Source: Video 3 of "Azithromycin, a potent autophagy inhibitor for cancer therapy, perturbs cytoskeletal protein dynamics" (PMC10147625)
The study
The authors study how the macrolide antibiotic azithromycin (AZM) acts on human cancer cell lines, looking for the proteins it binds and testing its effects on autophagy, lysosomes and the cytoskeleton.

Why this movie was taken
It is the vehicle (DMSO) control for a comparison with cells given 50 µM AZM, which are filmed in a separate movie. The cells are A549 human lung cancer cells stably expressing LAMP1-EGFP, a fluorescent lysosomal membrane protein used here to follow lysosomes; it is the only marker, shown in greyscale. Single-panel confocal time-lapse, started 4 h after DMSO was added, one image every 2 s for about 200 s. The clock printed at top left runs from 0.000 to about 3.4 min. Scale bar 10 µm. Individual vesicles were tracked in such recordings to measure displacement and mean velocity. No microtubule or nuclear marker is shown.

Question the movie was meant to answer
How are LAMP1-EGFP-labelled vesicles distributed in control cells, and how, if at all, do they move over a few minutes?

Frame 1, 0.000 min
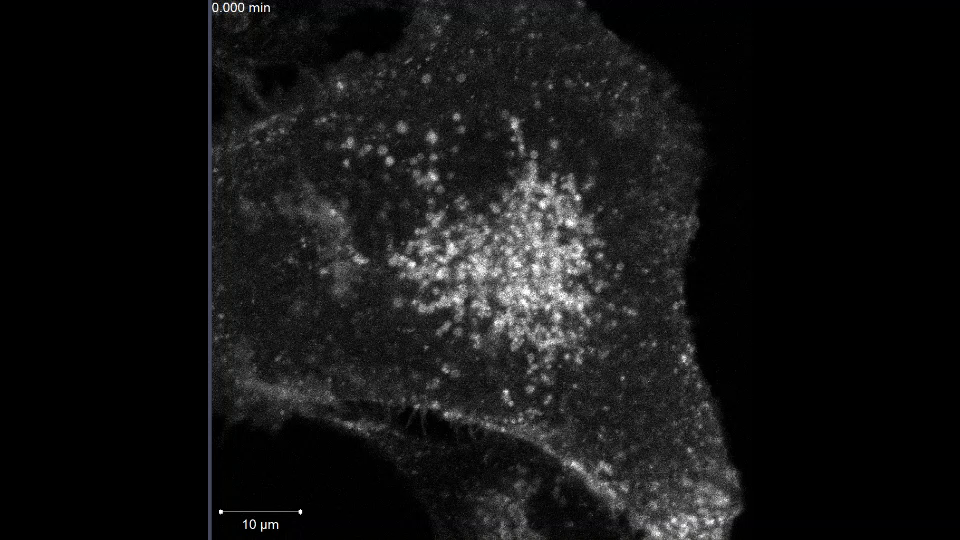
This A549 cell keeps most of its LAMP1-EGFP-bearing organelles in one dense central cluster, with a sparser population spread through the outer cytoplasm. LAMP1 spans the limiting membrane of lysosomes and late endosomes, so the marker reports those compartments without showing whether each is acidic or degradative. In mammalian cells generally, dynein carries lysosomes along microtubules toward the organizing centre and kinesins carry them outward. The balance sets their position, and gathering near the centre favours fusion with autophagosomes and late endosomes.

The cluster is roughly 25 µm across and packed with vesicles of about 1 µm or less, probably around the microtubule-organizing centre, though neither microtubules nor nucleus is marked. Isolated vesicles lie beyond it, and one short file extends from its margin, perhaps lined up on a shared track. Smaller puncta reach the cell periphery. Fainter signal along the cell border suggests some LAMP1 at the plasma membrane, as expected from exocytosis or from overexpressed protein trafficking via the surface.

This cell has had only DMSO for 4 h, so it sets the baseline for azithromycin. A single frame gives distribution alone; the following ones will test whether vesicles jiggle in place, run directionally, or exchange between cluster and periphery.

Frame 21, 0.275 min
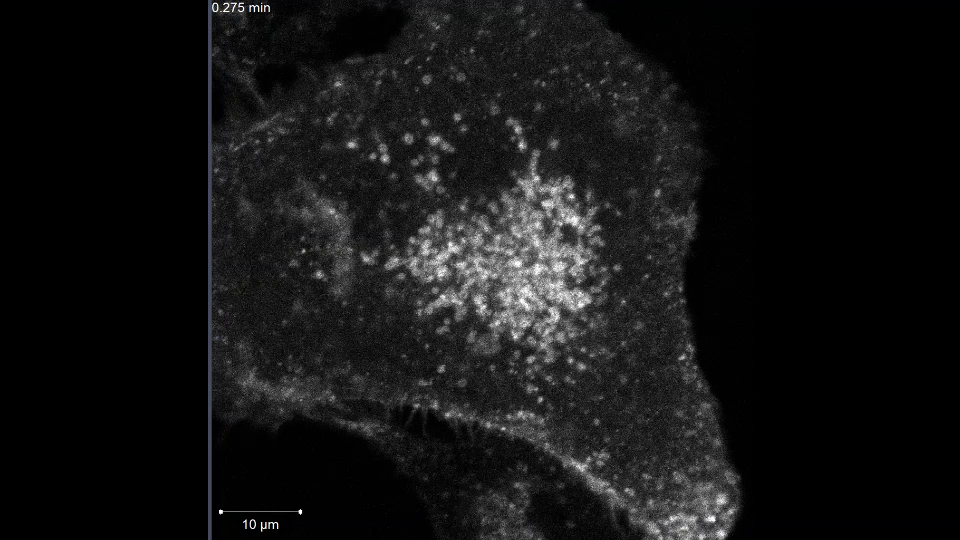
Over these 17 s the control cell reshuffles its LAMP1-positive organelles locally while keeping the overall layout. The central cluster keeps its size and position, but its internal packing changes, and a gap about 2 µm wide is now clear near its outer flank. Neighbouring vesicles have probably moved apart there, though an unlabelled organelle or movement out of the confocal plane could also leave a gap.

Mobility differs between vesicles. Two outlying ones barely move, several others nearer the cluster shift by about a micron, and the short file loosens but persists. A bright pair below the cluster leaves its starting site. The cell edge and its fine fibres hold still, so this is organelle motion rather than drift.

Such mixed behaviour suits brief motor-driven steps interrupted by tethering or crowding, with passive jiggling added. No net dispersal or compaction is evident, so any inward and outward transport is roughly balanced on this timescale. Within the cluster, vesicles are too crowded to follow individually.

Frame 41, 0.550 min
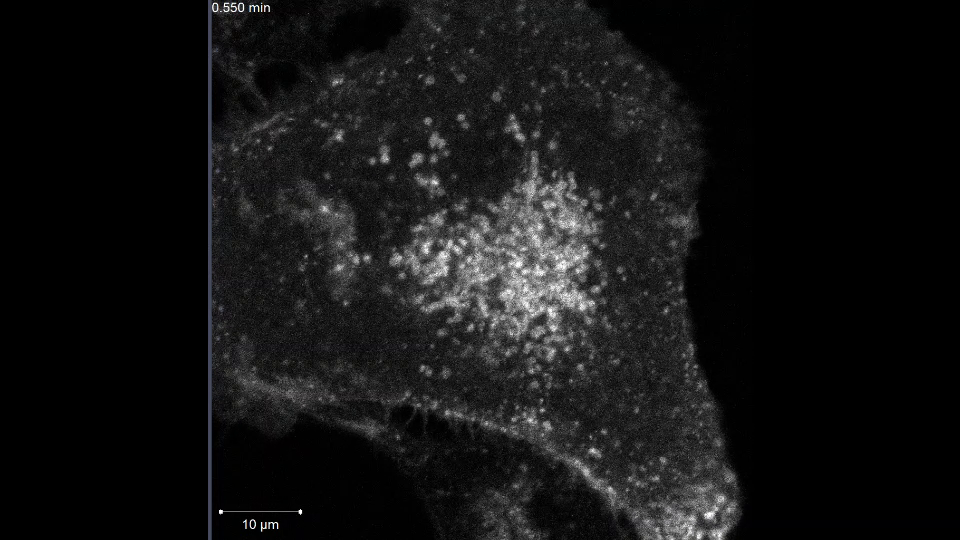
The control cell keeps moving its LAMP1-positive organelles in short, uncoordinated steps, while the central cluster keeps its size and place. The gap in the cluster's outer flank fills within about 4 s and does not clearly return. That argues against a stable unlabelled organelle sitting there, and favours vesicles shuffling locally or passing through the focal plane.

Beyond the cluster, a small vesicle group beside its inner flank shifts about 1 µm away, widening the space between them. An isolated bright vesicle that had been nearly still leaves its site within seconds, probably reappearing about 2 µm further toward the periphery. Others nearby only jostle, so a stationary vesicle may simply be paused, as expected if motors and tethers compete.

The radial projection from the cluster persists and now looks straighter and more continuous. It could be vesicles queued on a microtubule or a LAMP1-positive tubule; this single marker cannot separate them.

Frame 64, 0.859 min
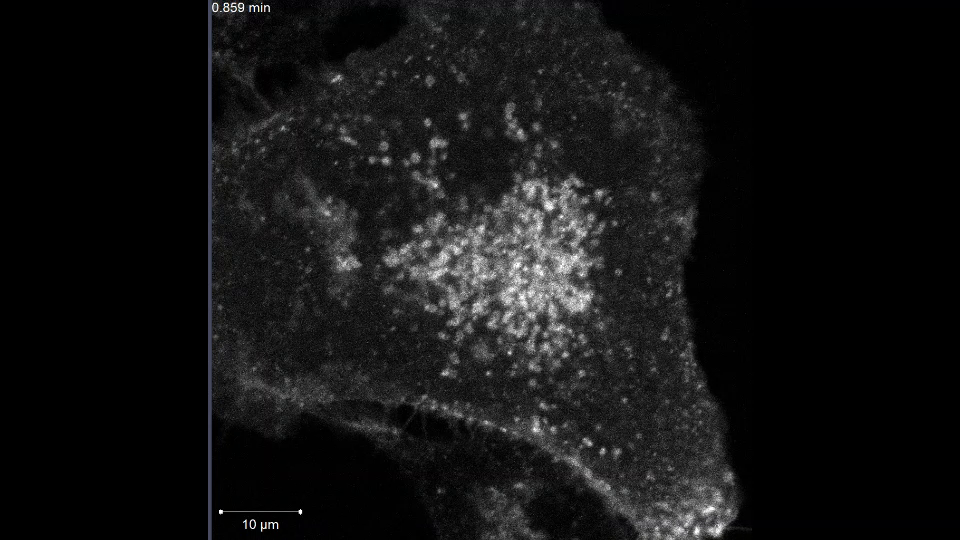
The control cell keeps remodelling the margin of its LAMP1-positive cluster through small local movements, while the cluster's centre and overall size hold. Its radial projection breaks up: the outer part separates as a short rod by about 0.65 min, and only loose puncta remain by 0.86 min. That argues against a long-lived tubule and favours vesicles briefly queued on a shared track, although a tubule that retracted or fragmented would look similar. A short curved extension also appears on the outer flank, lasts several seconds and is lost.

Below the cluster, one vesicle of a separated pair appears to travel about 2 µm to join its partner, after which the two stay close. Two vesicles between the cluster and the dimmer LAMP1 patch beside it shift into that patch. These are probably short motor-driven runs ending in docking, but contact alone does not show fusion. The movements point in different directions, so the cell shows no net inward or outward transport.

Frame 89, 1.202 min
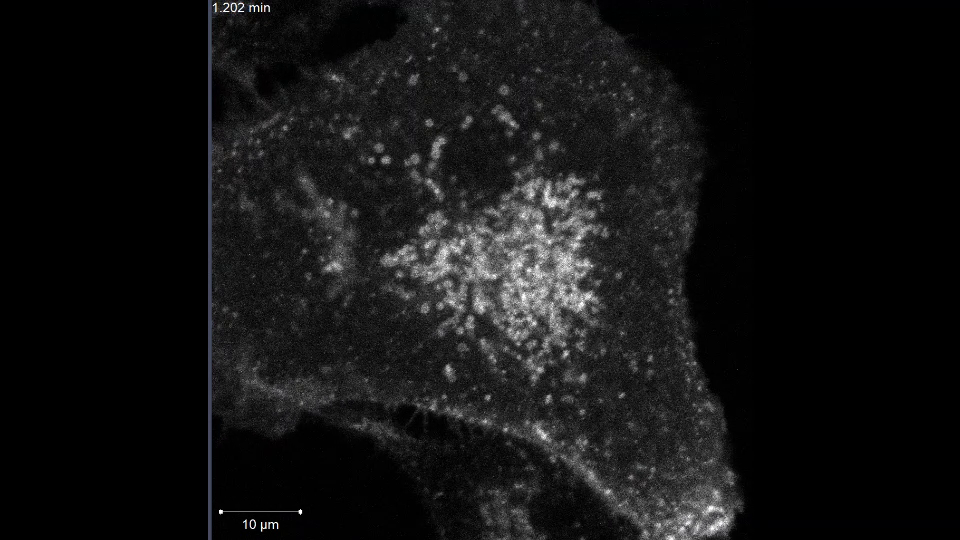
The control cell keeps its LAMP1-positive cluster in place while single organelles at its fringe switch between pausing and running. One outlying vesicle on the side opposite the docked pair stays still until about 1.1 min, then shifts roughly 2 µm within about 6 s. That supports the earlier idea that stationary vesicles may be paused, and the speed suits a short motor-driven run. Nearby, the end vesicle of a short row separates and moves outward, while another loose group lines up into a new file. Files thus form as well as break up, as expected if vesicles share tracks.

The pair below the cluster draws into one compact body and stays so for about 15 s, consistent with lasting docking; fusion is not resolved. Beside it, the cluster margin opens a narrow cleft, and a dim, round LAMP1 patch becomes a short streak, perhaps vesicles aligning or a compartment stretching. Net inward or outward transport remains undetectable.

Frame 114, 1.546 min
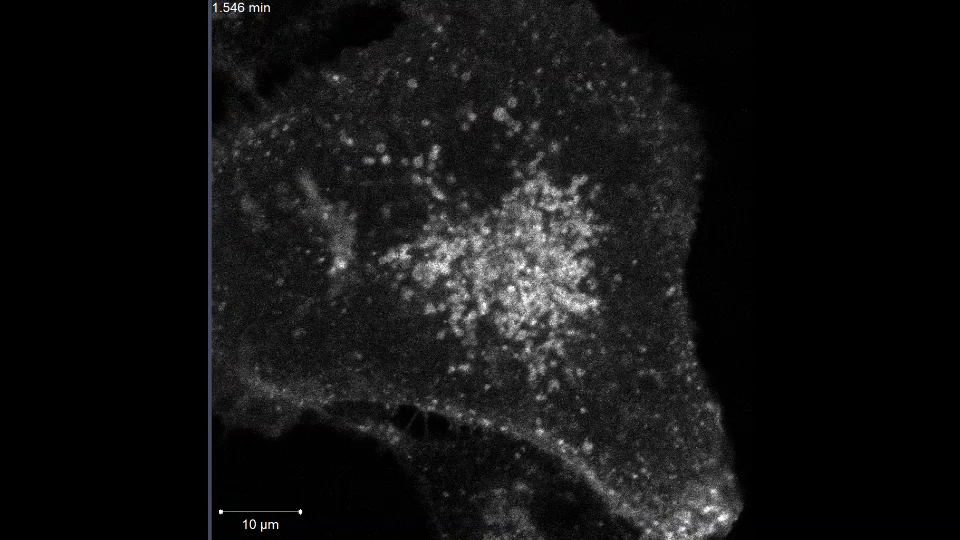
The control cell continues its balanced local traffic, and some associations between LAMP1-positive organelles prove temporary. The compact body below the cluster holds together until about 1.37 min, dims, and is replaced by a short row of small puncta by 1.55 min. The earlier docking therefore looks reversible, and fusion less likely, although the body may instead have left the focal plane while other vesicles arrived. The nearby streak also disperses by about 1.37 min, which favours briefly aligned vesicles over a stable tubule.

The cleft lengthens into the cluster at about 1.37 min, then closes within 4 s. On the outer flank, vesicles gather from about 1.44 min into a thick file several microns long, probably along a shared track.

Outside the cluster, a trio stays almost fixed, while a ring-like vesicle jostles until about 1.44 min and then moves about 2 µm toward the cluster in the last 6 s, probably a dynein-driven run. This again suggests pausing and brief runs under the same conditions; the cluster neither disperses nor compacts.

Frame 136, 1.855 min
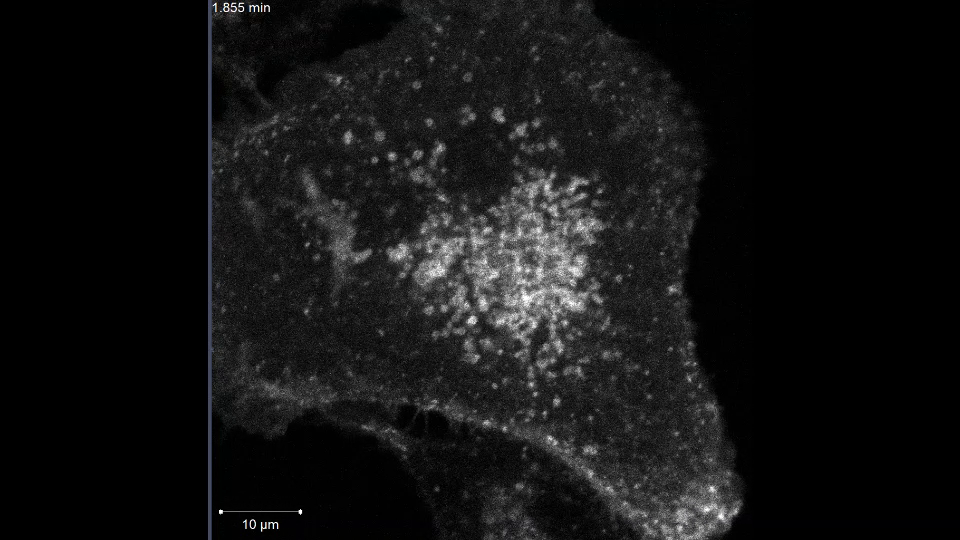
The control cell keeps its LAMP1-positive cluster in place while rearranging its margin into short radial rows, as expected if vesicles travel along tracks radiating from the cluster; without a microtubule marker this stays an inference. At about 1.58 min a thin strand links the lower margin to the row of puncta below it, but within 4 s the link is gone. Nearby, a beaded file several microns long forms by about 1.79 min and remains recognisable at 1.86 min, looking more like queued vesicles than a continuous tubule. The thick outer-flank file outlasts the brief strand, then loosens.

The ring-like vesicle continues its inward run for another 2 µm, then stops beside small puncta near the cluster's upper margin by about 1.65 min. It has covered some 4.5 µm in about 12 s, a directed run that suits dynein better than jostling. Another outlying vesicle shifts about 1.5 µm outward, so traffic still shows no net direction.

The inner tip of the cluster gathers into a compact group. Facing it, the dim LAMP1 patch gains a short projection from about 1.75 min, narrowing the gap to roughly 2 µm. It could be a vesicle leaving the patch or a tubule; contact is not seen.

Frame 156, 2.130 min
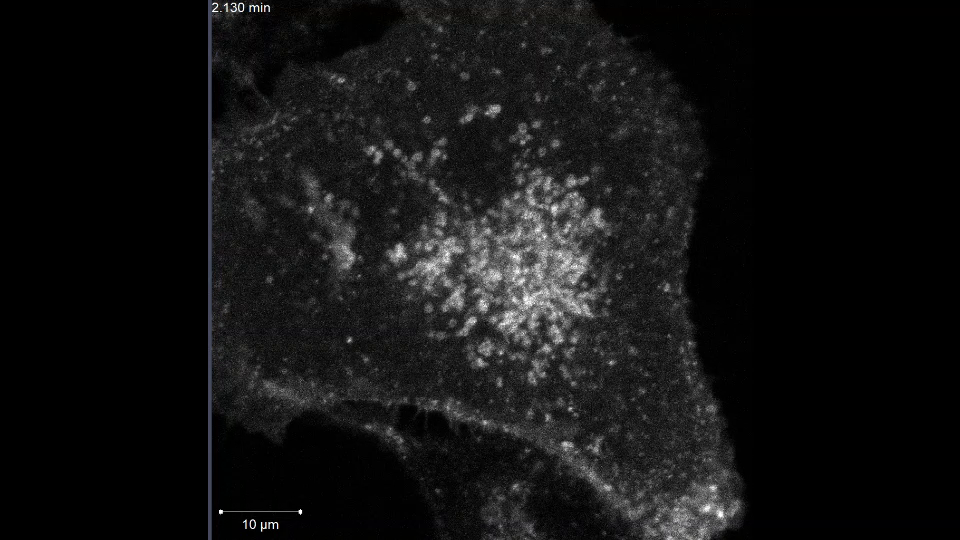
The control cell now carries an outlying LAMP1-positive organelle toward the cluster. The vesicle barely moves until about 1.92 min, covers most of a roughly 3.5 µm inward displacement by about 2.03 min, then slows beside the loose outlying vesicles. This pause-then-run is hard to explain by jiggling alone and suits a dynein-driven run, though neither motor nor track is visible.

Between those vesicles and the cluster, a thin curved strand becomes clear by about 2.03 min and is replaced by a straighter beaded row by 2.13 min. Vesicles probably share a track there, but a flexible tubule or a bending microtubule could also contribute; passage of cargo along the row is not resolved.

The LAMP1 patch loses its projection within about 4 s, reopening the gap to roughly 4 µm, so the approach did not lead to visible contact. The beaded file below the cluster also disperses by about 1.92 min. Despite the inward run, the cluster as a whole does not compact.

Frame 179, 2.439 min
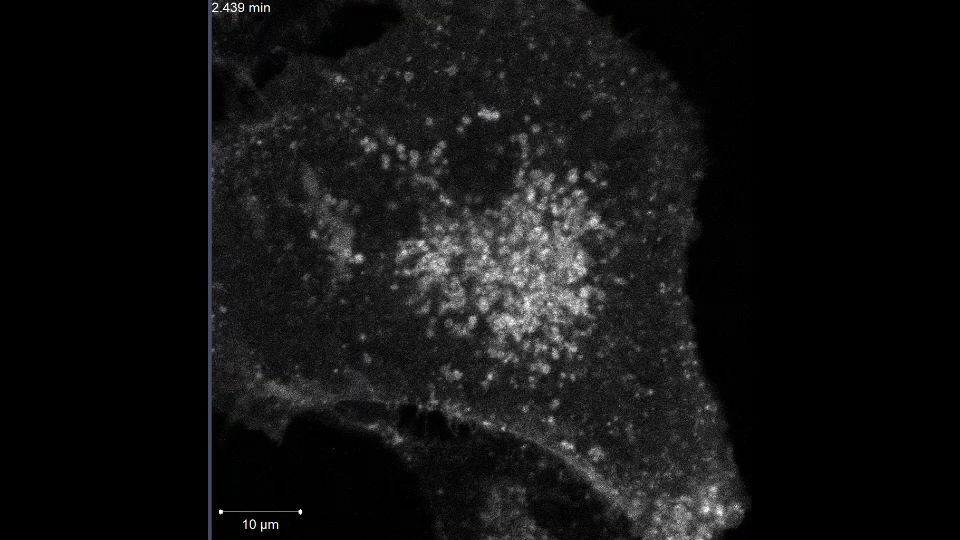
The control cell sends a small LAMP1-positive body obliquely outward from the lower fringe of its cluster, the counterpart of the inward runs seen earlier. A loose group there tightens by about 2.23 min, and a compact body beside it keeps its place until about 2.27 min. The body then moves about 3 µm in some 10 s, together with a dimmer ring-like neighbour, and stops by 2.44 min about 2.5 µm farther from the cluster's centre. A displacement this fast and consistent suits a kinesin-driven run, although vesicles there are close enough that its identity is probable rather than certain.

At the inner tip, a nearly separate vesicle group is drawn into the cluster margin by about 2.3 min, while the facing LAMP1 patch again shows a bright vesicle on its near edge without contact. The beaded row toward the outlying vesicles thins to short pieces, and a new file forms at the cluster's upper margin by 2.44 min. Individual organelles thus move both ways while the cluster keeps its place and size.

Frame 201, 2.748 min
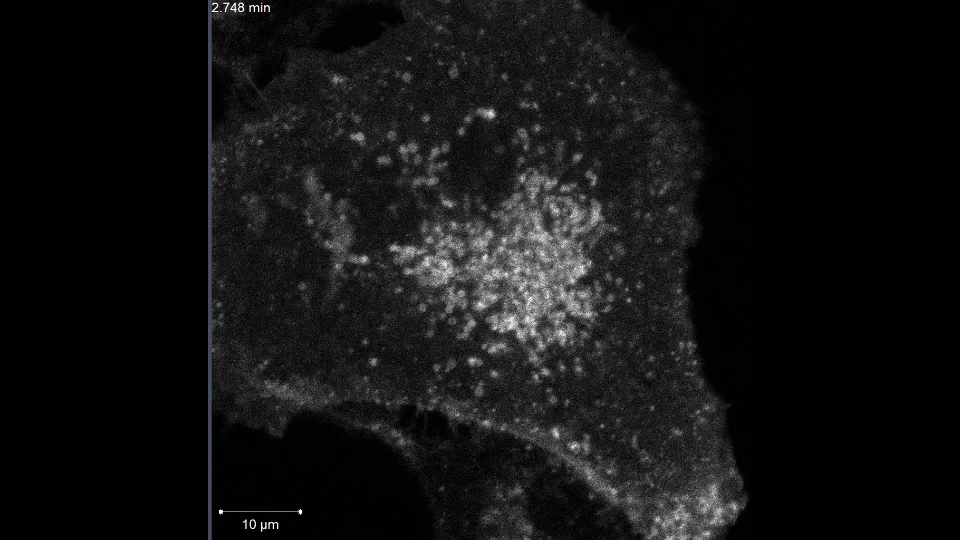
The control cell appears to bring back the LAMP1-positive body it had just sent outward below the cluster. The body starts back by about 1.2 µm near 2.5 min, pauses, shuffles at about 2.6 min and then advances again after 2.65 min, ending some 2.5 µm obliquely back toward its starting site. If it is the same body, as its bright, compact form suggests, a pause followed by reversal points to opposing motors acting on one organelle, probably dynein and kinesin, although it could also have switched tracks. In a purified system, those two motor types on one vesicle suffice for runs, pauses and reversals (PMC10662051). An outlying vesicle on the opposite side stays put until about 2.68 min, then shifts about 1 µm outward within 4 s.

The file at the upper margin loosens by about 2.58 min. Nearby, separate puncta link into a beaded arc that lasts, and from about 2.65 min vesicles in the upper outer cluster rearrange into curved rows around a narrow gap. The inner tip extends toward the LAMP1 patch, and the patch's near-edge vesicle steps about 0.8 µm toward the tip by 2.58 min and then holds, leaving about 3 µm without contact. Reversals like this could help the cluster keep its position and size despite constant traffic.

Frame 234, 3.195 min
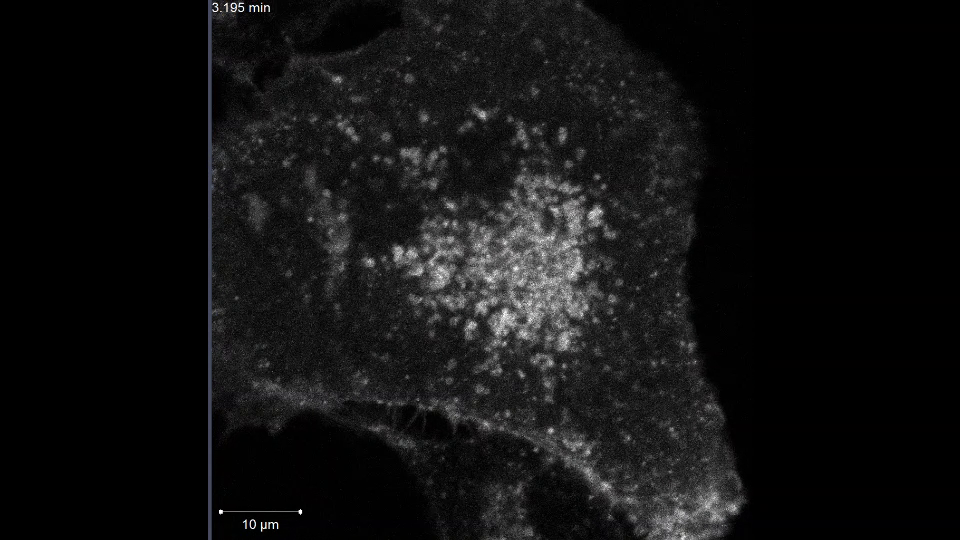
The control cell keeps exchanging single LAMP1-positive organelles around a stationary cluster. An outlying vesicle opposite the docked pair's former site runs about 2.5 µm outward by 2.89 min, then pauses and later drifts back about 1 µm, as expected for a short, probably kinesin-driven run that ends without lasting capture. The vesicle facing the LAMP1 patch stays almost still until about 3.16 min, then shifts a little over 0.5 µm toward the inner tip; faint beads lie between them from about 2.95 min. The two still do not touch, so delivery into the cluster remains unproven.

The narrow gap in the upper outer cluster becomes a clear slot about 1 by 3 µm by 2.95 min and persists, though shorter, at 3.20 min. Unlike the earlier gaps, it may mark an unlabelled organelle excluding vesicles, or durable local rearrangement. The body that turned back below the cluster returns close to where its outward run began, lingers until about 2.89 min and is then lost among its neighbours; a new radial file appears at the lower margin by 3.13 min.

The cell's lower border holds its position, with the thin fibres across the gap to its neighbour still in place, so the traffic is not a by-product of cell retraction.

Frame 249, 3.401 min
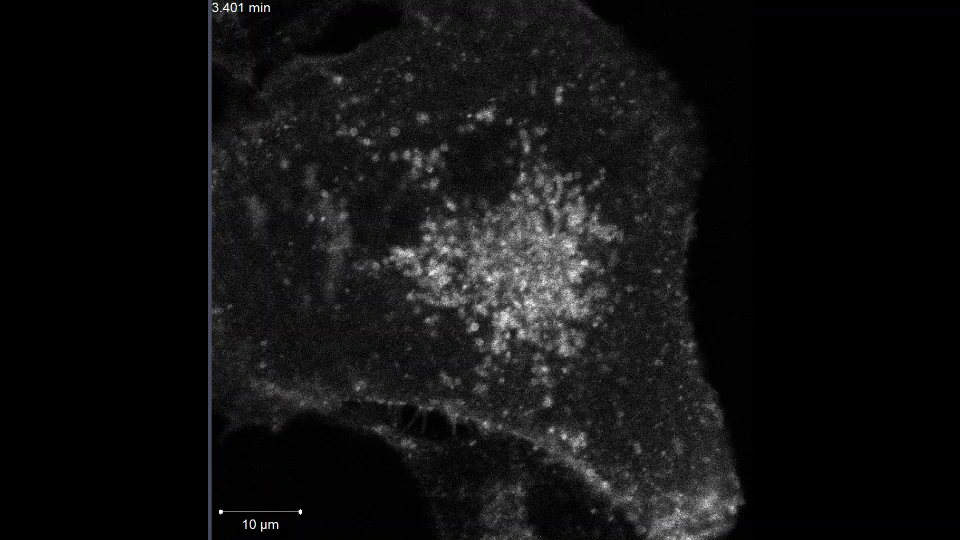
The control cell drives a tandem of two touching LAMP1-positive bodies about 4.5 µm outward from the outlying group beyond the cluster's upper margin. A compact, elongated organelle there barely moves until about 3.26 min, then resolves into two bodies that travel together. They jump about 1.5 µm in the first 2 s, slow to less than 1 µm per step, then cover about 1.4 µm in the last 2 s. Two fast phases in one direction suit kinesin-driven transport, and the shared path suggests that the bodies are tethered or follow one track, although neither motor nor track is shown.

On the outer flank, a bright vesicle group stretches into a short outward projection from about 3.30 min, and a row of puncta lines up toward the cluster's upper margin. The slot in the upper outer cluster narrows to a thin cleft, which weakens the idea of a fixed unlabelled organelle there. Faint puncta now lie between the inner tip and the LAMP1 patch, still without proven transfer.

The lower border still holds its position. Over 3.4 min, individual organelles pause, run and sometimes reverse, while the cluster stays put, consistent with balanced two-way transport.

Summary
Lysosome position generally reflects a contest between inward dynein and outward kinesin transport along microtubules (PMC9452499), plus tethering and crowding. Over 3.4 min, this control A549 cell keeps most LAMP1-positive organelles in one cluster roughly 25 µm across, while exchanging and rearranging organelles at its margin. Single organelles pause, then move in short bursts. A ring-like vesicle runs about 4.5 µm inward (1.44–1.65 min), and another organelle about 3.5 µm inward (mostly 1.92–2.03 min). A body below the cluster probably runs about 3 µm outward by 2.44 min, turns back from about 2.5 min and ends close to its starting site. A tandem of two bodies moves about 4.5 µm outward in two fast phases after 3.26 min.

Files of vesicles form and dissolve within seconds to tens of seconds, probably along shared tracks. A compact body that seemed docked from about 1.1 min is replaced by small puncta by 1.55 min, so the association was probably temporary. The cluster's area changes by only about 5%, and vesicles outside it move more than 1 µm outward about as often as inward, which suggests roughly balanced traffic. Motors, microtubules and acidity are not shown.

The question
The movie answers this clearly for distribution and partly for movement. LAMP1-EGFP vesicles concentrate in a persistent central cluster, with sparser vesicles extending to the periphery (0.000, 1.855 and 3.401 min). They do move: outside the cluster the typical net displacement is about 0.8 µm in 19 s, and some vesicles make directed runs of 2–5 µm in either direction (1.44–1.65, 1.92–2.03, 2.27–2.44 and 3.26–3.40 min).

Crowding hides individual motion inside the cluster. Sampling every 2 s and exit from the focal plane make some identities uncertain, so these values are estimates. This is one main cell treated with vehicle only; it sets a baseline but cannot show what AZM does.

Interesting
1. The vesicles keep out of a rounded zone about 8 µm across beside the cluster's upper margin, and a file borders it at 2.439 and 3.401 min. It could be part of the nucleus or a large unlabelled compartment. I am confident of the exclusion, not its identity; DNA and membrane dyes with z-stacks would test it.

2. The dim, hazy LAMP1 patch beside the inner tip narrows into a strand by 1.855 min and is fainter and broken by 3.401 min, having lost about a fifth of its brightness relative to the cluster, so bleaching alone is unlikely to explain it. It could be a surface fold, newly made LAMP1 in the Golgi, or vesicles out of focus. The change is clear but its cause is not; surface-LAMP1 antibody, a Golgi marker and z-stacks would separate these.

3. Dense LAMP1 puncta persist at the lower outer corner. If they belong to this cell, they may be a peripheral pool supporting exocytosis or adhesion turnover. I am moderately sure of the pool, unsure of its owner. A membrane marker, pHluorin-tagged LAMP1 and paxillin imaging would test this.

